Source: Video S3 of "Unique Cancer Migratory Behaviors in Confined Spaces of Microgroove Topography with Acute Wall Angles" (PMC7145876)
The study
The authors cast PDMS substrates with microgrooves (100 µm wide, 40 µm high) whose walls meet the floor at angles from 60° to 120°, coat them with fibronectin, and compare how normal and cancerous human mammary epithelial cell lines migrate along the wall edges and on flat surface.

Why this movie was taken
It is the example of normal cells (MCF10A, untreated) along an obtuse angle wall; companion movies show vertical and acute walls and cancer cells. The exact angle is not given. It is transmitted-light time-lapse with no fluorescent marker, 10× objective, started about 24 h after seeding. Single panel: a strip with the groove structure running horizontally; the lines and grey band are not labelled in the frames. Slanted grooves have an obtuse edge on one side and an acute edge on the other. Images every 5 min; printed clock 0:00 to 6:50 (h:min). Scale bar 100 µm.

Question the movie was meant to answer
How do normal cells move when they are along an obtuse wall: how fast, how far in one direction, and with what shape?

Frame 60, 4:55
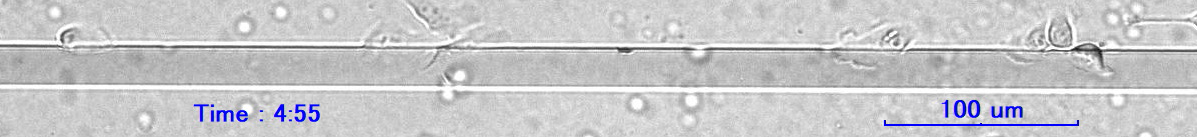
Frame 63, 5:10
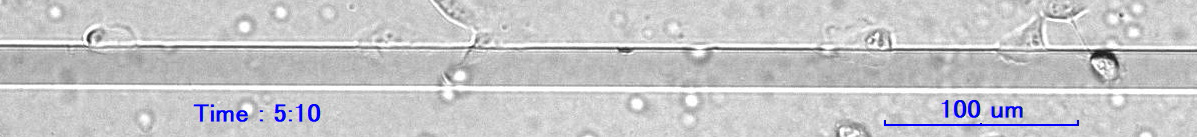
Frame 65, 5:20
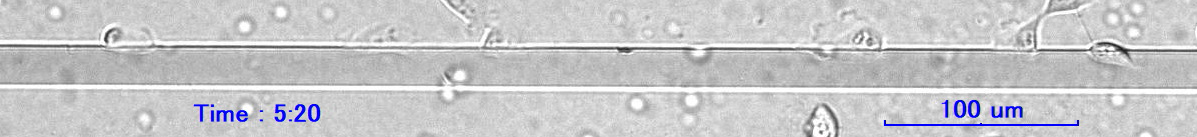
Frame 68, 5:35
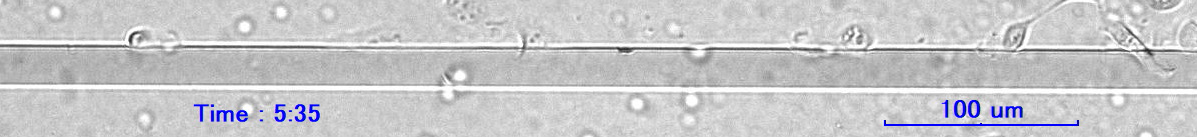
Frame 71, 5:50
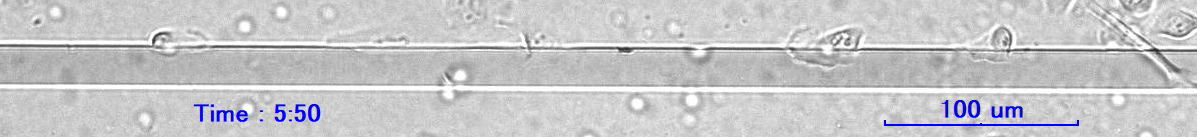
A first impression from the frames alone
A strand between sisters may haul one daughter's body off the wall and back over the edge. Seen: at 5:10 one daughter's body lies wholly on the band, with a straight strand of roughly 17-20 µm to its sister on the flat surface. By 5:20 it straddles the edge with the strand attached at its tapered end, and by 5:25 most of the near end lies on the flat side. The strand shortens towards 13 µm although the sister has not come back towards the edge. The strand is gone as a whole line by 5:35, and the large elongation that follows cannot come from it. Inference: tension in the strand, plausibly an uncut cytokinetic bridge, may choose which face this daughter occupies. Daughters are known to pull on bridges while respreading. Independent spreading of this daughter is an equal rival.

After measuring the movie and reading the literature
Thread-linked daughter cell returns from wall to floor
In one dividing normal breast cell beside a sloping wall, one daughter slid onto the wall and came back to the floor while a thin straight thread still joined it to its sister, but the movie cannot tell whether the thread pulled it or the cell simply spread back by itself.

The observation holds in one pair; the cause cannot be decided from this movie. The tests that would decide it, cutting the strand and labelling it, were not done, and none of the unlinked cells measured (0 of 2) made the same full return from the wall.

In Fig 1b of the source paper the thin dark line is the concave floor-wall edge and the grey band is the sloping wall. The mother rounds up beside the edge and divides at about 4:25. One daughter slides onto the wall, its centroid going from 2.3 um on the floor side at 4:40 to 7.8 um on the wall side at 5:05. Its sister moves away across the floor, and a straight thread appears between them: 14 um at 5:05, 18-19 um at 5:10-5:15, 12 um at 5:30, no whole line at 5:35. Over 5:10-5:30 the daughter returns to about 4.5-4.8 um on the floor side. Drift is below one pixel.

Several results weaken the hauling story. While still joined at the tips, the daughter first moved onto the wall. During the return only 4.7 um of its displacement lies along the thread, cosine 0.32. Its upper margin kept advancing after the thread had gone, about 31 against 29 um/h. An earlier version of this comparison came from clipped measuring boxes and is withdrawn. A wall-side process grew at the same time, which looks like two-ended spreading. Two of two unlinked cells moved onto the edge and back, and 44 um/h is ordinary for these cells.

Other results favour a pull. The thread is straight, the sister's margin is drawn to a point, the thread shortens as the body crosses, and two of five steps align with it. The body's floorward motion ends about when the thread disappears. Both unlinked cells only straddled the edge, with at most 0.5-0.58 of their area over the wall against 0.86 here.

On balance I put independent respreading at about 60% and a material pull at about 30%. That the thread is an uncut cytokinetic bridge is inferred from timing. The left dividing pair stays in broad contact, and none of five other movies supplies a case.

The source text read, Figs 1, 2, 3 and 5 and supplement page 1 do not show it. The abscission literature already describes tensed straight bridges and daughters moving together before the cut, and migration breaking bridges. Only the setting, a concave wall edge, is left as new.

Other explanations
R1: strand tension contributes materially to the return (about 30%). For: straight strand, cusp, shortening, two well-aligned steps, floorward body motion stopping about when the strand goes. Against: weak overall alignment, upper margin still advancing afterwards, earlier motion the other way while linked. One event, no recoil. 
R2: order reversed: daughters reapproach by themselves, the bridge relaxes and is cut. This overlaps with the best guess. For: HeLa daughters stop and move together shortly before a cut 10-15 min later; here shortening from 5:15, loss by 5:35. Against: those bridges are compressed, this one stays straight. 
R3: the strand is a retraction fibre or tether, not a bridge (about 25%, a question of identity that can hold with either account). For: it appears as broad tip contact is drawn apart. Against: it joins sisters at a plausible time. 
R4: optical artefact or drift (under 3%). Against: checks. 
R5: pulling by the third cell (about 3%): it contacts the sister, not the wall daughter.

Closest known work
PMC9730121 (opened at passages), the nearest: review of abscission mechanics. Same: daughters migrate apart and respread, straight bridges are likely tensed (about 1.4 nN), daughters then stop and move toward each other before the cut. Differs: reported for HeLa, including on micropatterns, with reapproach treated as tension release; the passages read contain no wall edge. What is left as new: only the setting, one linked pair across a concave edge. 
PMC5823655 (opened at passages): fibroblast daughters pull on and break the bridge by migration; previously suspended cells, outcome rupture rather than repositioning. 
PMC5484713 (opened at passages): the group's earlier microgroove paper, wall climbing by non-cancerous cells when walls are below 20 um; no division passage found by keyword. 
PMC7145876: source paper, opened. 
PMC2893098 (not opened; abstract): centriole movements in cytokinesis, includes MCF10A.

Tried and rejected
Upper-margin speeds of 34 and 37 um/h from a check were artefacts of box limits and are replaced by a check. Simple texture masks merged touching cells before 5:05 and background after 5:35; after 5:35 a check excludes neighbours with a hand-set diagonal and still takes in some edge texture. The left dividing pair: lower daughter from +1.9 um (4:50) to -2.2 um (5:15), but in broad contact with its sister until about 5:20, so neither a repeat nor a strand-free control. The S5 rounded pair was not counted. The right migrating cell keeps its nucleus on the floor side, a poor control. The two unlinked cells are partial controls only. No midbody dot could be assigned.

